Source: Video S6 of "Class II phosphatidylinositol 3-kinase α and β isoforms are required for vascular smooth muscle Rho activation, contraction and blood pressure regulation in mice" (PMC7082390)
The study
The authors remove two class II PI3-kinases, PI3K-C2α and PI3K-C2β, singly or together, in mice and in cultured aortic smooth muscle cells, and test effects on blood pressure, contraction, calcium and Rho signalling.

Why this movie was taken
It is part of the Rho measurements in cultured human aortic smooth muscle cells (HASM). Cells carry a RhoA-FRET sensor and received control siRNA (left panel) or siRNAs against both C2α and C2β (right panel). Endothelin-1 (1 µM), a receptor agonist, is added at 1 min according to the caption (the methods mention a 2 min baseline). Pseudo-colour shows the FRET ratio in arbitrary units, from blue/violet (low) to red (high); a higher ratio reports more active RhoA. Spinning-disk confocal, stated as 10 s intervals for 10 min. The printed clock runs only from 0 to 0.690 s, which does not fit the caption and should not be trusted. Scale bar 10 µm.

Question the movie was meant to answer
Does the RhoA signal change after endothelin-1, when and where in the cell, and does it differ between the two siRNA conditions?

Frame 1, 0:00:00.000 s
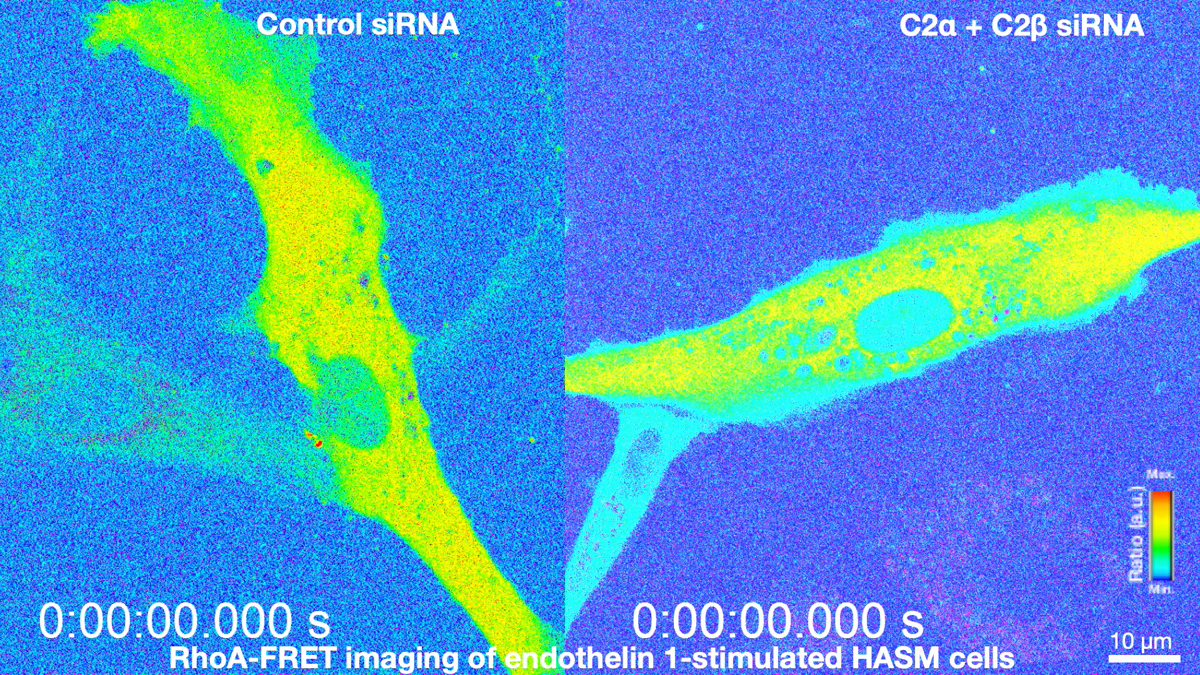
Vascular smooth muscle cells set vessel tone partly through RhoA. In such cells, endothelin-1 receptors couple to Gq, which raises calcium, and to G12/13, which recruits exchange factors that load RhoA with GTP. Active RhoA then drives Rho kinase to inhibit myosin phosphatase, so myosin stays phosphorylated and contraction is sustained. PI3K-C2α and C2β make 3-phosphoinositides, largely on endocytic membranes, and the experiment asks whether RhoA activation needs them.

This first frame should precede endothelin-1, so it shows resting cells. Both main cells are elongated and spread, and neither is visibly rounded up. Their cell bodies already give an intermediate-to-high ratio, consistent with some basal RhoA activity, and the double-knockdown cell is not obviously lower than the control. The nuclei and thin margins read lower, especially the ruffled edges of the knockdown cell, and small vacuole-like compartments in the cytoplasm do too. Because thin or weakly expressing regions can read low if background contributes to the ratio, this pattern, like the low-reading neighbouring cells, does not by itself map RhoA activity. The tiny maximal spot beside the control nucleus is probably debris or an aggregate. The informative comparison will be each cell's change from its own baseline.

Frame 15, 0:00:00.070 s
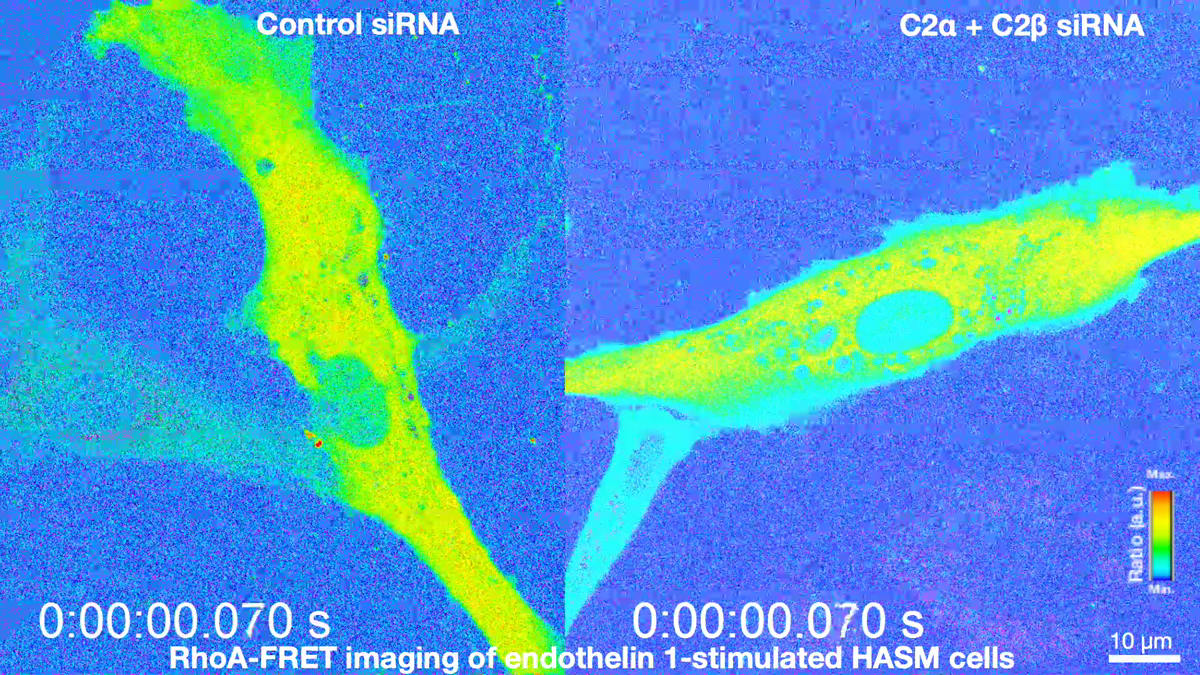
Neither cell shows a clear RhoA response yet. The cytoplasmic ratio stays in its starting intermediate-to-high range in both the control and the double-knockdown cell, with no wave, no new hot region at the membrane and no convincing difference between conditions. If each 0.010 clock step stands for one 10 s frame, about 70 s have passed. That would put endothelin-1 addition only just behind us, or still ahead if the baseline lasted 2 min, so the steadiness probably reflects a stable baseline rather than a failed response.

The cells are nevertheless active. The knockdown cell remodels its ruffled upper margin, where the broad fringe draws into a more pointed protrusion, and its vacuole-like compartments shift slightly around the nucleus. Such edge turnover is probably ordinary actin-driven ruffling, and it shows that this cell keeps a dynamic edge despite the siRNAs, although ruffling alone does not show that it migrates. The control cell keeps its outline almost unchanged, and neither cell has visibly contracted.

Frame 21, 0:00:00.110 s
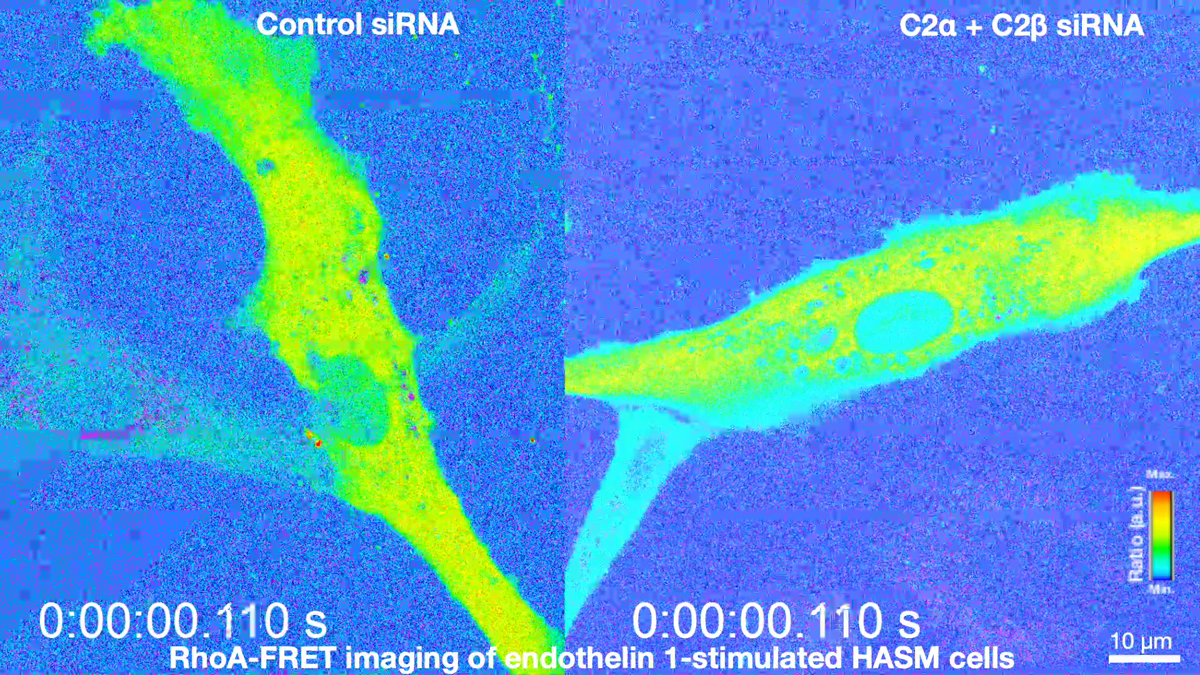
RhoA activity has not risen in either cell; if anything both read slightly lower. The control cell's cytoplasm holds its starting ratio until the end of the interval, then dips across much of the cell body and the lower process. The double-knockdown cell slips by a similar small amount, but gradually and along its whole length. Uniform dips without a front or a membrane focus are the opposite of what G12/13-driven RhoA loading should produce. Because they occur in both separately imaged cells, bleaching, baseline drift or video encoding explain them at least as well as falling RhoA activity.

If each clock step is 10 s, the caption puts endothelin-1 about 50 s earlier, whereas a 2 min baseline would mean it has not arrived. Absence of a rise therefore cannot yet be called a failed response.

The knockdown cell's pointed edge protrusion flattens into a broader ruffle, which fits continuing, probably Rac-driven, actin turnover. Neither cell visibly shortens.

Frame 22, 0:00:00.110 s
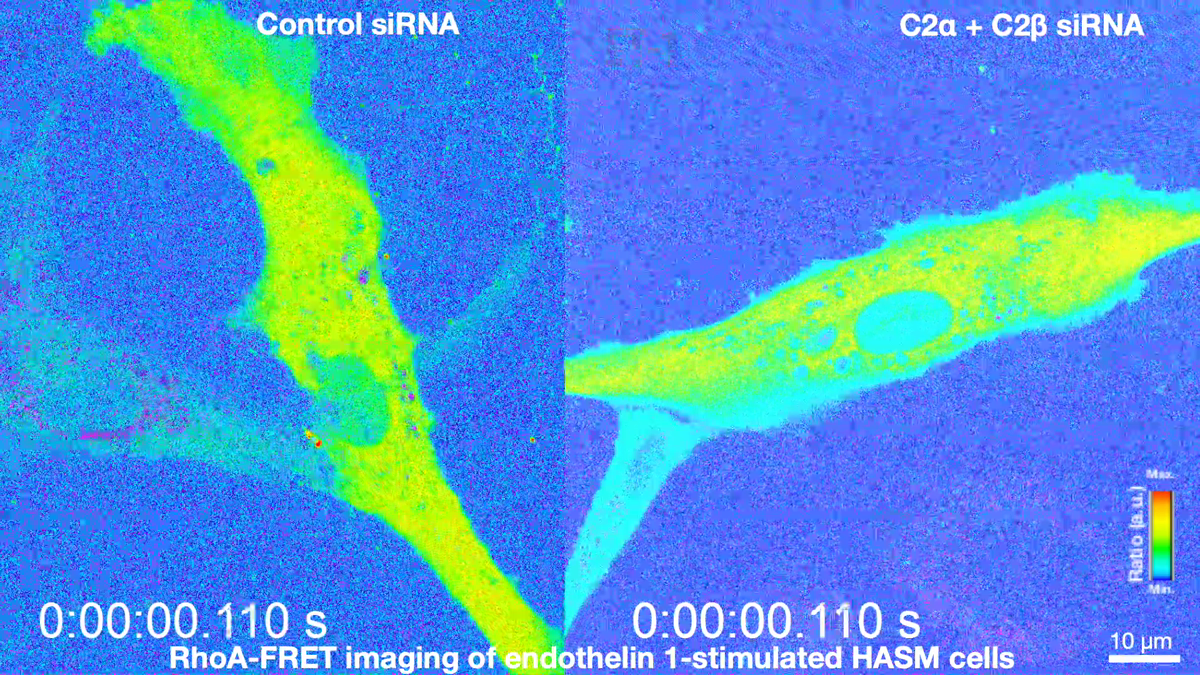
Neither cell changes its RhoA signal or shape here. Both panels still carry the same clock reading, so this is probably the same acquired time point shown again. The control cell keeps the slightly lower cytoplasmic ratio it had just reached, and the double-knockdown cell keeps its baseline pattern, with the same ruffled margin and the same compartments around the nucleus. Because no new biological time has clearly passed, this does not test whether the control cell's dip persists, nor does it count as a failure to respond to endothelin-1.

Only the dim neighbour beside the control cell and the cell-free area read differently, and they do so without any change in the cells, which points to video compression. My earlier use of those regions as a hint of an imaging shift was therefore weak evidence, and the cause of the dip remains open.

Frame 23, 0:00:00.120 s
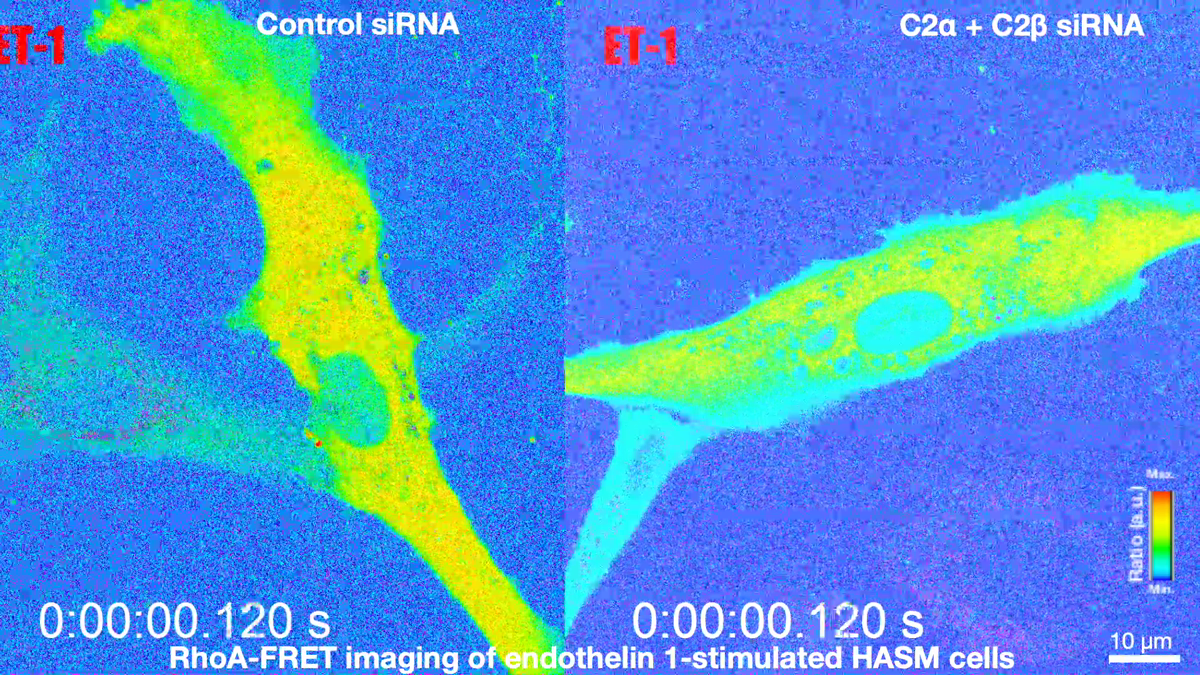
The control cell's sensor ratio steps up in the very frame that marks endothelin-1, while the double-knockdown cell does not move. At 10 s per clock step the label falls at 2 min, matching the methods rather than the caption; the earlier frames were therefore all unstimulated baseline, and the control cell's dip was not a response to agonist.

The rise spreads through the control cytoplasm, from the body around the nucleus into the lower process, with no membrane focus or travelling front. G12/13-coupled exchange factors could begin loading RhoA within seconds, but a jump completed within one frame is suspiciously fast. About a third to a half of it only reverses the preceding dips, and the dim neighbour also reads slightly higher. In the companion ionomycin movie, the control cell makes a similar one-frame jump exactly when the label appears, merely restoring its starting ratio, so part of this step is probably made by the video encoding. A sustained rise above the starting level would favour real RhoA activation. Neither cell visibly shortens, and the knockdown cell's flat signal is too early to call a blocked response.

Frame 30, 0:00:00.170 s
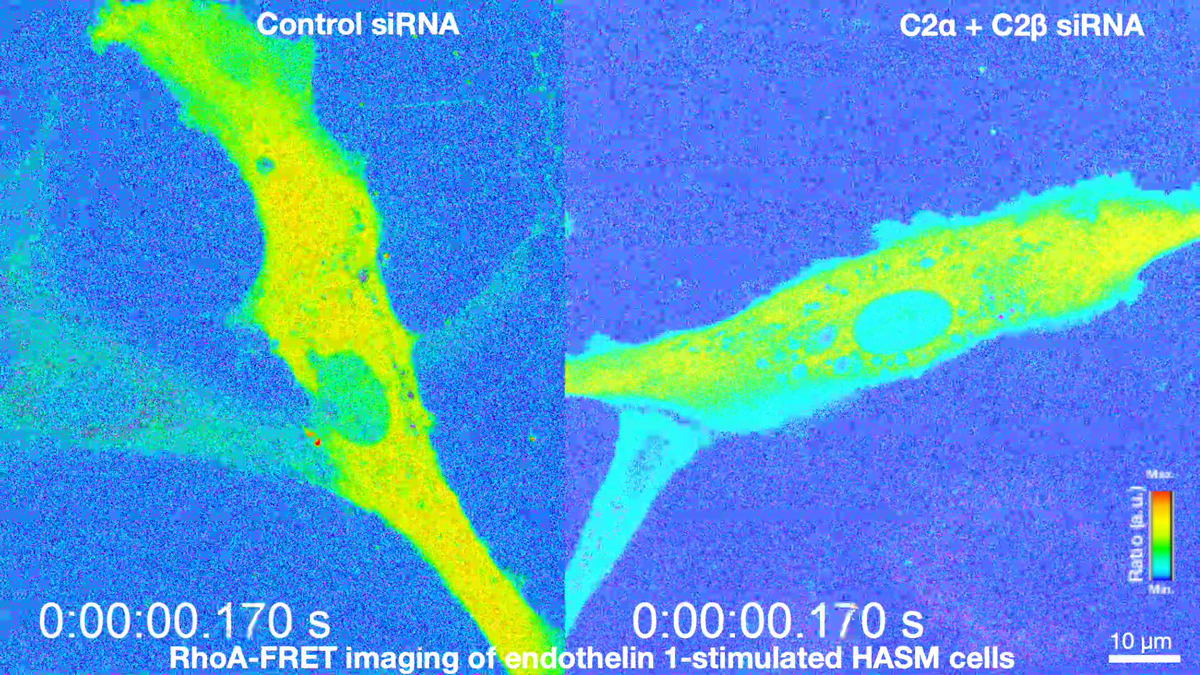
The control cell does not build on the RhoA-sensor step seen when endothelin-1 was added. About 50 s later, if each clock step is 10 s, its cytoplasm has drifted lower around and above the nucleus, giving back roughly a third of the step, with no hot membrane region or spreading front. The ratio that remains is only slightly above the level before agonist, by an amount comparable to the small dip seen then. A brief, weak activation countered by GTPase-activating proteins remains possible, but baseline fluctuation or an addition-related imaging shift would look the same.

The double-knockdown cell recovers very slightly but essentially holds its ratio, so the conditions have not clearly separated, and nothing yet shows that loss of C2α and C2β blocks a response. Its upper ruffle keeps remodelling into broader lobes and its vacuole-like compartments rearrange beside the nucleus, continuing the activity seen before agonist. Neither cell shortens. Slow mixing or slow G12/13 coupling could still delay the response, so the next minutes matter most.

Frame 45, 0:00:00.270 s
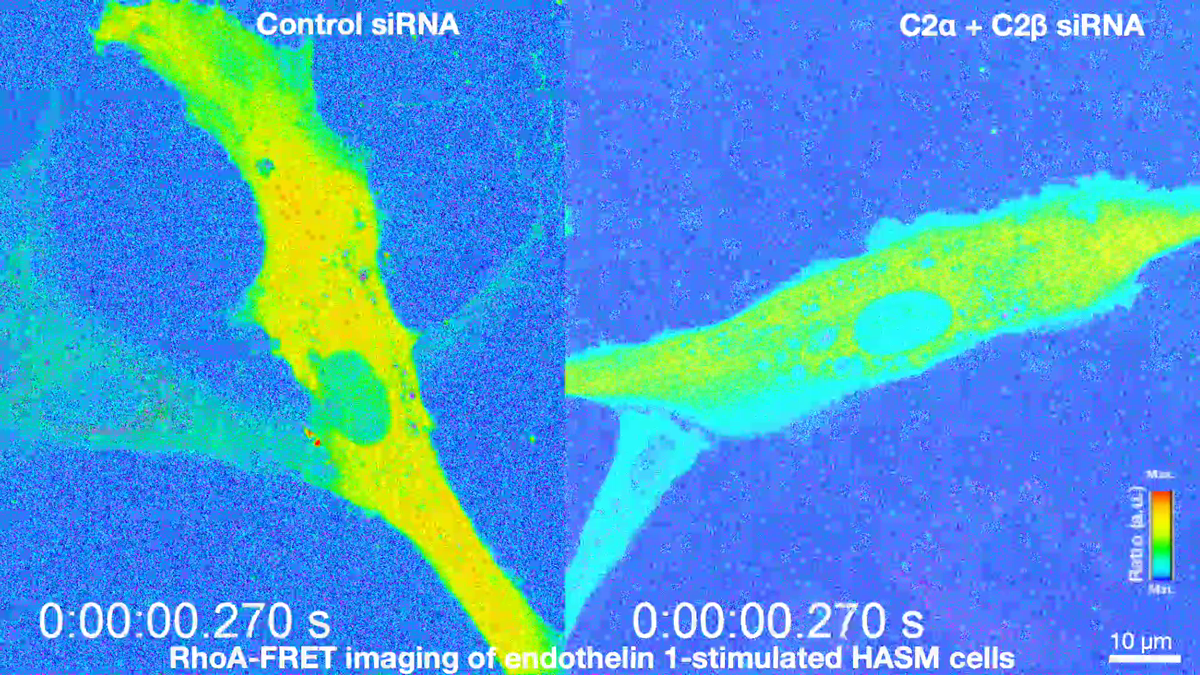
The control cell now seems to be slowly activating RhoA, while the double-knockdown cell drifts the other way. Between about 1 and 2.5 min after endothelin-1, if each clock step is 10 s, the control cytoplasm between the nucleus and the upper process climbs gradually to a higher ratio, above both its start and the step at addition. The nucleus stays nearly unchanged, so a uniform imaging shift is less likely than for that step. The rise is modest and diffuse, with no membrane focus. That would fit receptor-driven GTP loading gradually outpacing GTPase-activating proteins, although the sensor may not resolve where activation begins.

The knockdown cell falls across its cell body by about as much as the control cell rises. This continues a decline that was already under way before agonist, so bleaching, encoding or falling basal activity could explain it. About half of the separation between the cells therefore comes from the knockdown cell's drift rather than from the control cell's response. Its direction is the one expected if C2α and C2β support RhoA activation, but one cell per condition cannot establish that. Neither cell visibly shortens.

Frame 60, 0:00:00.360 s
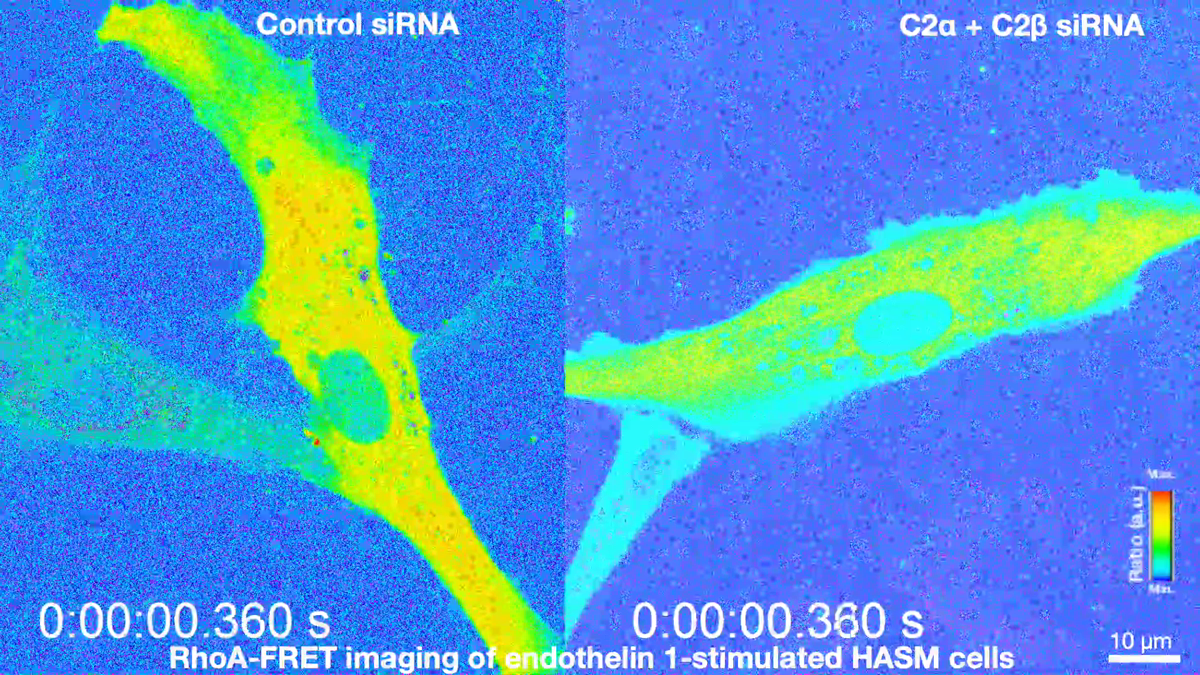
The control cell holds its modest RhoA rise and edges slightly higher, while its upper process starts to change shape. From about 2.5 to 4 min after endothelin-1, if each clock step is 10 s, the cytoplasm above the nucleus and in the lower process stays raised, as if GTP loading and hydrolysis were close to balance. The broad sheet of the upper process reads lower, its margin draws in and its tip withdraws by about 1 µm, leaving a higher-ratio strip near the tip. This could be the start of local retraction, with RhoA activity kept in the thicker strip. However, an isolated speck on the coverslip beside this cell begins to fade too, so the focal plane may be rising and losing the thinnest parts of the cell.

The knockdown cell's cytoplasm stays near its recent, lowered level, so its earlier downward drift does not clearly continue. It keeps ruffling: a small lobe grows at its far left end while lobes along the upper margin reshape. It does not shorten, and the control cell body between the nucleus and upper process keeps its width, so any contraction is confined to the process.

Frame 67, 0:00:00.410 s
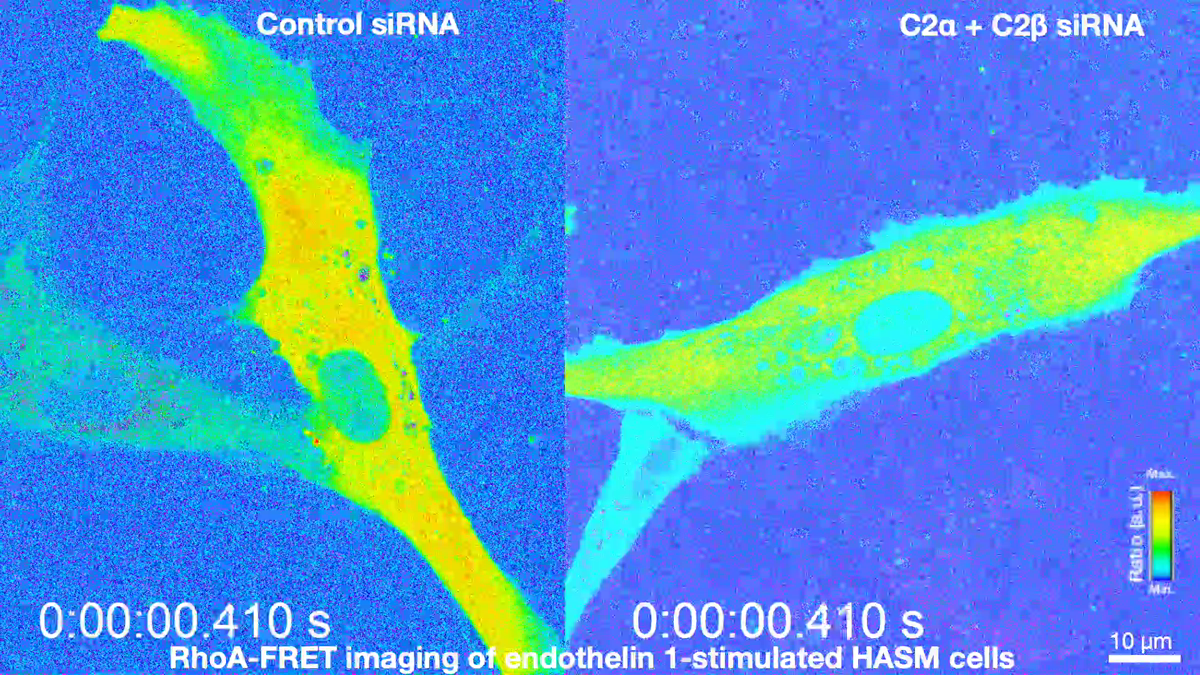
The control cell keeps RhoA raised in its body from about 4 to almost 5 min after endothelin-1, if each clock step is 10 s, while its upper process thins further. The highest ratio remains in the body above the nucleus and gains slightly; continued receptor signalling probably keeps GTP loading roughly matched to GTP hydrolysis, although a ratio alone cannot show how fast RhoA is cycling. The sheet of the upper process falls clearly and stands apart from the higher-ratio strip running to the tip. Local retraction could thin the sheet in this way. The coverslip speck and the spot beside the nucleus fade over the same period, so a rising focal plane probably contributes, and it may also favour higher ratios in the thick body.

The double-knockdown cell recovers very slightly from its low point, which makes progressive bleaching a less likely explanation for the difference between the cells. Its margin stays active: the small lobe at its far left end shrinks a little, and the lobes along the upper right edge draw in. This looks like ordinary ruffle turnover, because its overall outline does not shrink.

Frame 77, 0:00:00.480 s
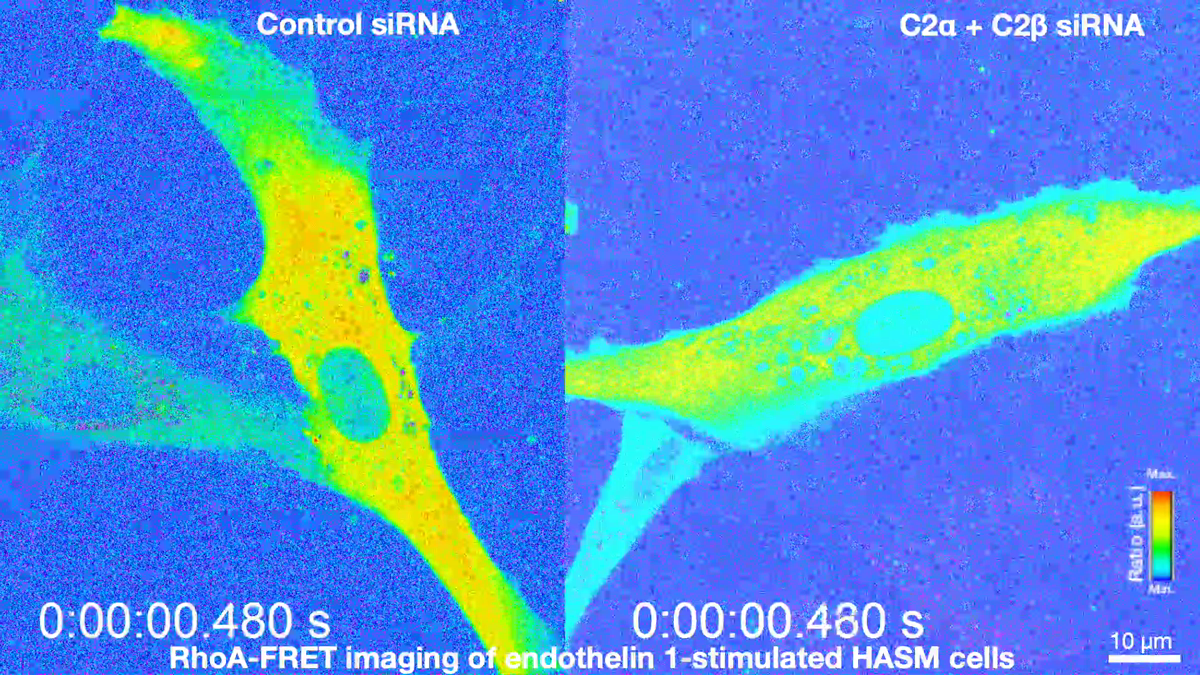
The control cell keeps RhoA raised from about 5 to 6 min after endothelin-1, if each clock step is 10 s, but the signal becomes strongly uneven along its length. The cell body above the nucleus and the lower process hold or slightly gain, while the sheet of the upper process falls steeply and its margin draws in. The strip near the tip narrows but brightens locally to a high ratio, so the tip itself does not simply lose RhoA activity. Local retraction that gathers the remaining cytoplasm into a thin cord would give this pattern. A rising focal plane is the main alternative: the coverslip speck loses about half its contrast in this interval, the nucleus reads lower with a crisper outline, and the dim neighbour's nucleus emerges. A small spike on the cell's side lengthens, probably local edge remodelling or a fibre left at an adhesion.

The double-knockdown cell's cytoplasm edges up late in the interval, most visibly toward its two ends, while its nucleus stays low. This recovers part of the earlier downward drift and softens any description of a flat signal: a weak or delayed response is possible. The control cell still reads higher, though one cell per condition cannot settle the comparison. The knockdown cell's ruffles keep reshaping, and it does not shorten.

